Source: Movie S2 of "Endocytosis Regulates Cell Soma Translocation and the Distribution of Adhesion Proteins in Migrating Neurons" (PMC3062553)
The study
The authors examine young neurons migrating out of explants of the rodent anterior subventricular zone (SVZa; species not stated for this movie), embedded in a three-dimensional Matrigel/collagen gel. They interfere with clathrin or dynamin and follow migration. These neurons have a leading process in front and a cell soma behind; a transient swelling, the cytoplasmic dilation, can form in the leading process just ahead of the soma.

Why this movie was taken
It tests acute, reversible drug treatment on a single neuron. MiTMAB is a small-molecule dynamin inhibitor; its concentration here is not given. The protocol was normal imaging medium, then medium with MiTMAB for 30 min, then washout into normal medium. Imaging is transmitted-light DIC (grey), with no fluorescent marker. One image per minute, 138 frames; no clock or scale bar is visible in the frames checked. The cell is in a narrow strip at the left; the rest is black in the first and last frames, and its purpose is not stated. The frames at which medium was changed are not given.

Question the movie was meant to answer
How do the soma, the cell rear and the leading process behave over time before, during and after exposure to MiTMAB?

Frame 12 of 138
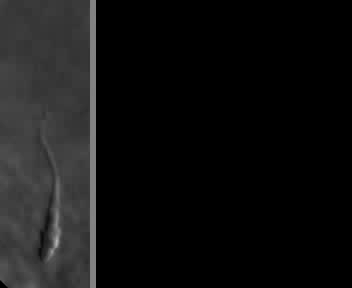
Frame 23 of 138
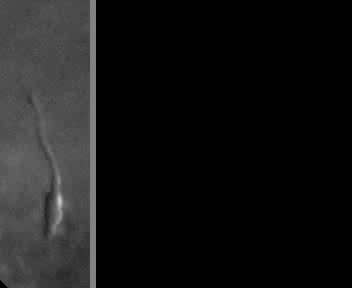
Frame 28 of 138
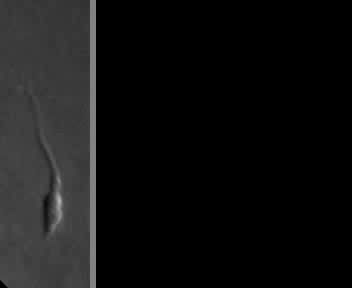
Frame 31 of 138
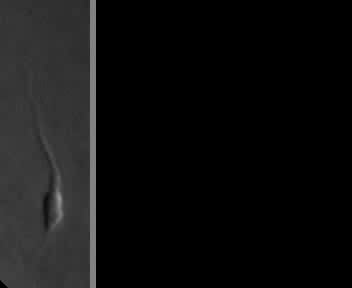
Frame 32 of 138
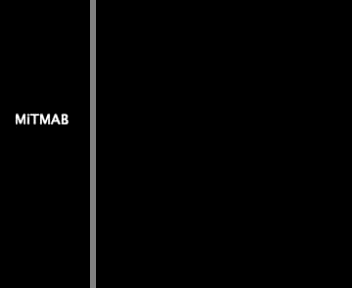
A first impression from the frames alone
The early-drug rear retraction may be the delayed end of the pre-drug jump, so slow rear release may not be special to washout. Seen: after the first jump the soma does not round up. It stays elongated with a tapered, slightly scalloped two-part outline in frames 20-37, and becomes one compact round body only when the rear draws in during frames 40-44, in MiTMAB. After washout the order is similar: bulk forward (110-111), a tail left behind, tail drawn in and soma rounding (118-126). Inference: both jumps may have two steps, bulk translocation followed by a separate rear collapse, and the first jump may have finished in the drug. This revises my earlier reading that the rear lag after washout was unlike the pre-drug jump. It would also mean that final rear release can proceed in early MiTMAB and that what fails is starting the next cycle. The alternative is that the drug-era shortening is a separate contraction or a response to the medium change.

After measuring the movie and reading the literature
Cell rear finishes shortening after dynamin drug arrives
In one of two filmed neurons given a dynamin-blocking drug, the stretched rear of a cell that had already stopped jumping was drawn in during the first minutes of drug, within the space the cell already filled; whether this was the end of the earlier jump is untested.

What would decide this question is missing: no nuclear marker, no vehicle switch, and no cells switched at known phases of the cycle. The one comparison in the same drug, Movie S3, did not repeat the event. The claim is therefore limited to one cell.

A migrating neuron moves by jumps: the bulky body slides forward and the rear is pulled up behind it. The first reader proposed that the rounding seen early in MiTMAB is the delayed end of the jump made before drug.

The description holds. After the first jump the body stopped by about frame 17 but stayed about twice as long as wide, its rear fixed at y 237.6±1.0 during frames 18-26. It became compact mainly during frames 39-44, when the rear advanced 16 px at 3.2 px/min. One correction: shortening had begun before drug, in frames 26-31, about a quarter of the total. After washout the body moved first and a narrow tail was drawn in over frames 113-124 at 2.1 px/min.

Two measurements favour completion of the old jump. The front shoulder of the body held from frame 16 to 41, and the final rear position lay inside the area already occupied. An untreated cell in S4 also drew its rear in 25 px over 30 min while its widest point stayed put, though its jump was not filmed.

Several go against it. S3 was also elongated at drug onset and stayed so. None of the other three filmed untreated jumps paused and then collapsed: S1 resolved within two minutes, S5 left a small spike for about ten, S3 advanced gradually. This rear paused at least nine minutes and then moved fast, unlike the steady washout tail. The start-to-start interval, about 24 min, suits a separate small translocation, and the front shoulder did move somewhat after frame 42. A medium-change response is less likely, since the taper came first, S3 did not contract and the washout switch had no effect, but it cannot be excluded; S4 shifted across its own drug switch.

The paper already shows the event: its Fig 3C kymograph steps near drug onset, and its text describes a single translocation near the beginning of treatment, quickly resolving rear bulbs in normal cells and sloped rear movement after washout. At 30 µM transferrin uptake was unchanged, so movement in drug does not show independence from dynamin.

The observation is confirmed in one cell. Delayed completion is the leading reading at about 40%, barely ahead of a separate translocation. That the drug blocks the start of the next cycle is untested.

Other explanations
(1) A separate small somal translocation, the paper's category 'a single somal translocation near the beginning of treatment' (about 35%). For: interval about 24 min against plotted means of about 17 min pre-drug and 28 min during; abrupt step; the nucleus could have been in the rear lobe and moved up; front shoulder ends several px further forward. Against: front does not move until f42; rear enters no new territory. 
(2) Contraction or rounding caused by the medium change or by MiTMAB itself, a surfactant-like compound (about 22%). For: fastest phase begins about 3 imaged minutes after drug; no vehicle switch exists; in S4 rear and soma lie 13 px further forward after the MDC switch. Against: tapering starts before the switch; S3 shows no such response to the same drug; the washout switch in this cell changes nothing (plateau means 211.1 and 210.1), though the cell was already round. 
(3) Artefact of drift, focus or splice (about 3%). Background shift f37-44 is 0 px by phase correlation (not validated on a known shift) and the leading process stays in place; brightness jumps make some frames noisy (f7, f10, f12, f23) but thresholds agree on the rear to within about 3 px.

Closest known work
Nearest: PMC3062553 (source, opened): same cell and same movement, fits its 'single somal translocation near the beginning of treatment'; treats slow rear resolution as a post-drug effect while noting transient rear bulbs in normal cells. What is left as new: only the reading that the early-drug step belongs to the earlier jump, plus the measurements that shortening began before drug and stayed within the old footprint, in one cell. PMC11790904 (passages opened): leading-process extension, calcium and rear actomyosin drive somal translocation in 3D Matrigel; same rear contraction, no delayed second rear step in the passages. PMC7642122 (passages opened): swelling, centrosome then nucleus, trailing process in interneurons; no delayed rear collapse in the passages. PMC4289176 and PMC5331215 (abstract openings only): two-stroke nucleokinesis; different question. Schaar and McConnell 2005 and Bellion 2005 are cited in opened papers but were not read, so rear-bulb kinetics may already be described there.

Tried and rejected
Locating the nucleus from DIC texture: not possible, so nuclear versus rear timing cannot be tested. Segmented 'widest point' alone jumps between lobes in f13-40, so replaced by front shoulder and rear at three thresholds. Segmentation before about f13 is unreliable (rear touches image bottom), so first-jump speed is not quoted. Treating f17-f40 as 23 min: rejected, five of those frames are title cards. S4 change across the MDC switch: fibre correlation gave zero shift but may lock to static content, so only suggestive. A general claim that rear release proceeds in early MiTMAB: rejected, S3 speaks against it.

